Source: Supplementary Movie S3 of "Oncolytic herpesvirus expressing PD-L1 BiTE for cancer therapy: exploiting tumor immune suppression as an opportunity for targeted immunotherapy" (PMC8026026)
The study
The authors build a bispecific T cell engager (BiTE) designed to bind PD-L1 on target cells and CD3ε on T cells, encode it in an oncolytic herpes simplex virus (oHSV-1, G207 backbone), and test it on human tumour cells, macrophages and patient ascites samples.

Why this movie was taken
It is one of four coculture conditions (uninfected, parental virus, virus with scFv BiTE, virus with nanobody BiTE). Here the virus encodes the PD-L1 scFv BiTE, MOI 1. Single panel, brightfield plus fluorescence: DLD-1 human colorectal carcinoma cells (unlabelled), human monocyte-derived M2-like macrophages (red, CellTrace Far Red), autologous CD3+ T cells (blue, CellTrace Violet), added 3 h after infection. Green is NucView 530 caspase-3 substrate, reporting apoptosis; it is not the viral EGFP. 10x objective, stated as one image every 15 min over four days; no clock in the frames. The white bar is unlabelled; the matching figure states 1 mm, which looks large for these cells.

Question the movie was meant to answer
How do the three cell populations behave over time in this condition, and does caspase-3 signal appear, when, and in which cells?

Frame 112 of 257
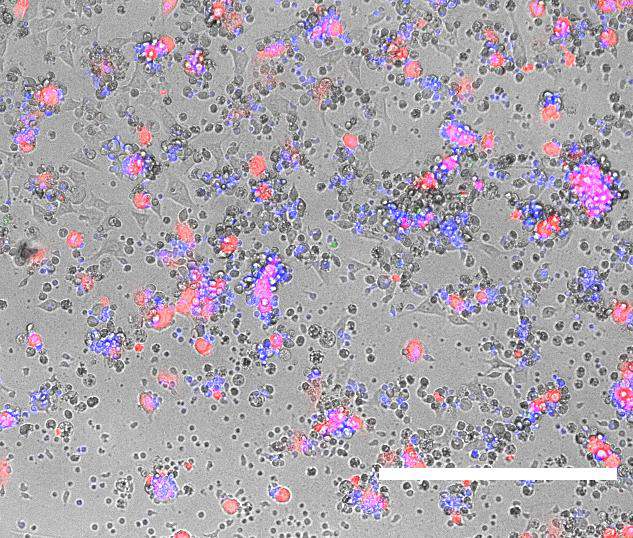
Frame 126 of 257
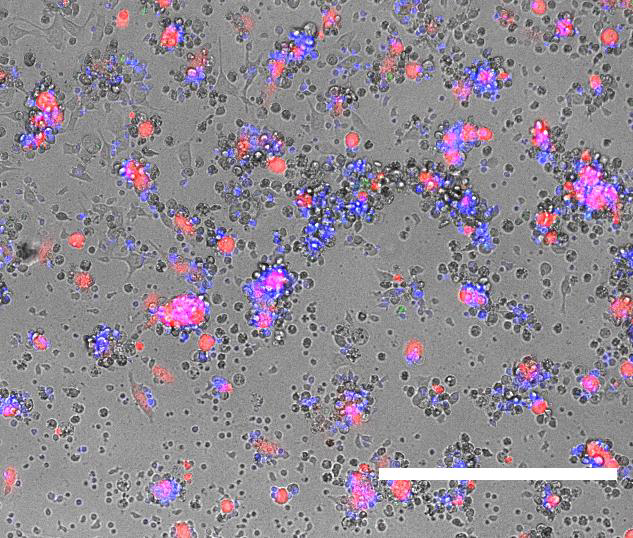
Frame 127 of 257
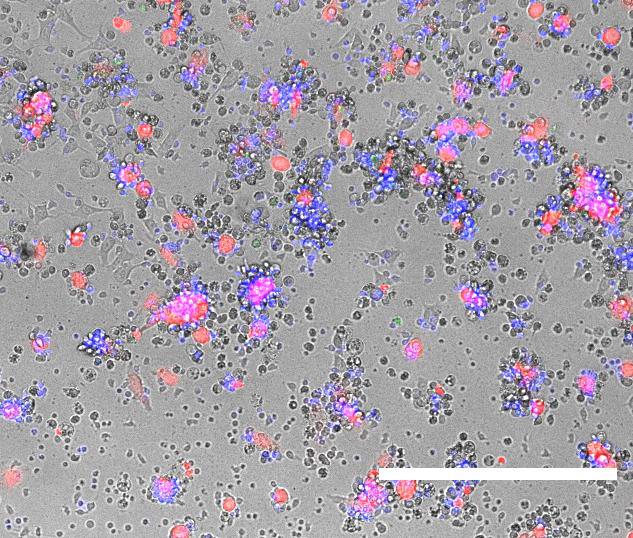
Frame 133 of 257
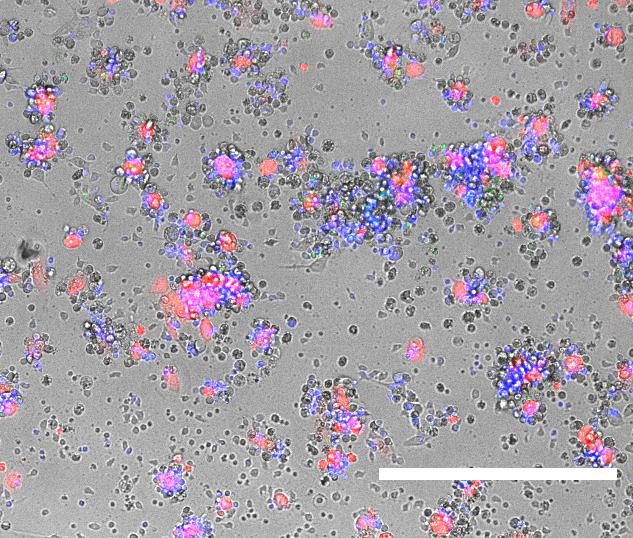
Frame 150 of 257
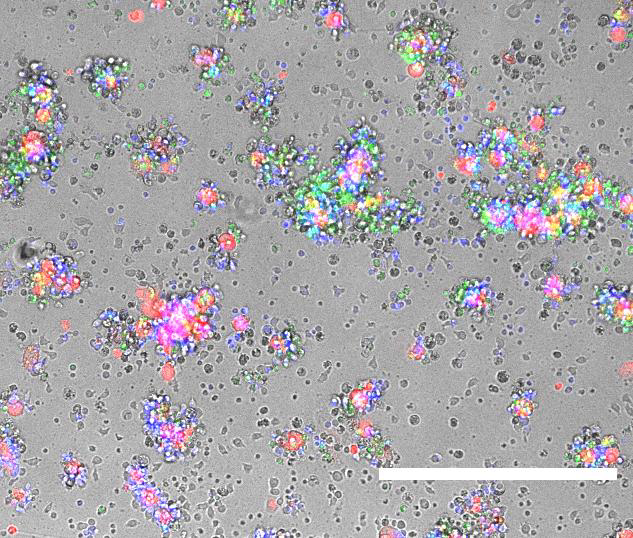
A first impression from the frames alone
Mixed clusters look layered: macrophage core, T cells around it, rounded tumour cells outside. Seen: several separate rosettes share one arrangement, with a CellTrace Far Red macrophage inside, T-cell dye on and around it, and dark granular unlabelled cells outermost. The notes describe gathering but not radial order. Inference: activated T cells may act as a middle layer, binding PD-L1 strongly on the macrophage and more weakly on loosened DLD-1 cells, so the BiTE could sort a three-cell assembly by adhesion strength. Macrophages would then recruit T cells to tumour cells rather than shield the tumour. Simple order of arrival (T cells first, detached DLD-1 cells later) would look the same, and the largest aggregates are less ordered, with some macrophages at their edge.

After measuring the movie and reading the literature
Unlabelled cells join macrophage–T cell clusters late
In one field each of two cultures given a virus that makes a T-cell-linking drug, T cells gathered on macrophages early and unlabelled cells, by look mostly rounded tumour cells, collected around these clusters later, giving a loose inside-to-outside order whose cause was not tested.

Red macrophages, blue T cells and unlabelled colorectal cancer cells share a dish with a virus that makes a PD-L1/CD3 engager. The first reader saw onion-like clusters: macrophage, then T cells, then tumour cells. The tests that would prove this, optical sections, labelled tumour cells and PD-L1 removal, were not done and cannot be run on these movies.

The order is partly there. In S3 frames 100-124 the full order holds in 57% of 129 cluster-frames, against 16% after shuffling, and it repeats in the nanobody movie. It is more common in medium and large clusters than in small ones. But it is a gradient. T-cell dye fades within one to two T-cell widths of the macrophage, while unlabelled texture is already high in the contact ring, 0.44 against 0.24 farther out. Nor is the depth order specific to the engager: T cells lie inside unlabelled cells as strongly in the uninfected movie, so projection and simple crowding may make much of the look.

Timing is more informative. In both engager movies T cells gather round macrophages from about frame 13, and unlabelled cells build up only from frames 67-73. That lag is 13.5-15 h at the stated interval, longer if the movie truly spans four days. Uninfected cultures also grow T-cell coats, without a late build-up; parental virus shows only a small rise at the end. Coated macrophages, however, already had more unlabelled neighbours at frames 40-64, so the steps overlap.

Sorting by adhesion strength through a T-cell bridge is not supported. Coated macrophages have more unlabelled neighbours than naked ones in S3, but the later S4 differences are not significant, with few naked cells. Naked macrophages gather them too, and so do T-cell clumps without a macrophage. A lag test found weak links in both directions. Macrophage and T-cell cultures without tumour cells cluster with the engager viruses (Supplementary Fig. 15). The simplest account is sequence, but arrival order and adhesion order cannot be separated here.

Limits: one field per condition, re-sampled clusters, and uncertain identity of the unlabelled cells. Large dark ones look like rounded DLD-1, but sizing failed; thick clusters may also inflate the unlabelled signal.

The paper shows the clusters (Fig. 6D) and reads clumping in ascites as T-cell activation; I found no account of their order or timing. The nearest opened work is a three-population engager movie without macrophage targets; mixed tumour, T-cell and APC clusters are known. What is left is modest.

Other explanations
1. Adhesion-strength sorting with T cells as a required middle layer (about 8%). FOR: depth order repeats in both BiTE movies; T-coated macrophages have more unlabelled neighbours than naked ones in S3 (0.59, n=85 v 0.45, n=107; 0.68, n=61 v 0.42, n=64; objects pooled over frames). AGAINST: unlabelled cells reach the macrophage contact ring; naked macrophages collect them too (S3 0.42-0.45 v 0.20-0.27 elsewhere; S4 0.41-0.43, n=13 and 15, v 0.26-0.27); so do macrophage-free T clumps (S3 0.51, n=81 and 45; S4 0.39, n=145, and 0.46, n=109). The later S4 coated-naked difference is not significant (p=0.2, 0.08), with few naked cells. S2 had only 1 and 3 coated macrophages, so no test there. Two-hour lag test: T coat to later unlabelled gain t=2.1 (S3, n=399) and 0.4 (S4, n=141), upper field 1.8 and 2.0; reverse direction t=2.3 and 0.1. Weak and not directional. PD-L1 per cell on macrophage v DLD-1 was not compared in the material I read.
2. Projection or segmentation artefact as the main cause of the layered look (about 17%). FOR: 2D widefield; S1 gives the same blue-over-unlabelled AUC without late build-up; S2 strict order exceeds its null by a similar ratio. AGAINST: S2 has no blue-over-unlabelled order; the two time courses separate.
3. Outer unlabelled cells are largely T cells with faded dye (about 10%). FOR: CellTrace dilutes on division; T cells at lower left of S3 show little blue; sizing failed. AGAINST: many look about twice T-cell width and granular. The ring time course was not re-run on the upper field alone.
4. T-cell coat caused by the BiTE: weakened, because uninfected S1 shows an equal coat (0.24-0.33).

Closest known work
Nearest opened: PMC5538299 (passages): EpCAM-BiTE EnAd, three-population time-lapse (unlabelled tumour cells, red fibroblasts, blue T cells, caspase). Same assay and T-cell killing; no macrophage target, no layering in the passages read. Left as new: only the two-step timing and the loose radial gradient with macrophages.
PMC6873687 (passages): T-cell engagers against macrophages, armed EnAd tested with DLD-1. Same redirection to macrophages; no mixed-cluster architecture in passages read.
PMC12779571 (passages): clusters of CD8 T cells with tumour cells and/or APCs, macrophages included, isolated from melanoma. Same partners; ex vivo, no engager, no radial order found.
PMC6143661 (abstract only): activated T cells aggregate via LFA-1/ICAM-1 in tumours.
PMC8771540 (abstract only): confocal time-lapse of T-cell engagers on organoids; no macrophages mentioned.

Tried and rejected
First texture mask covered the intact monolayer and was replaced. LoG sizing and disk-halo sizing collapsed to 4-6 px features and say nothing about identity. Two-hour lag test: weak, mutual, not consistent between movies. Strict-order percentage is not a clean specificity test, because clusters lacking pixels count as failures. S3 has a brightness jump at frame 126 only and no duplicate frames. Detected bars (137 px S3, 150 px S4) do not fit the 1.8-fold difference in cell size, so printed bars were not used.

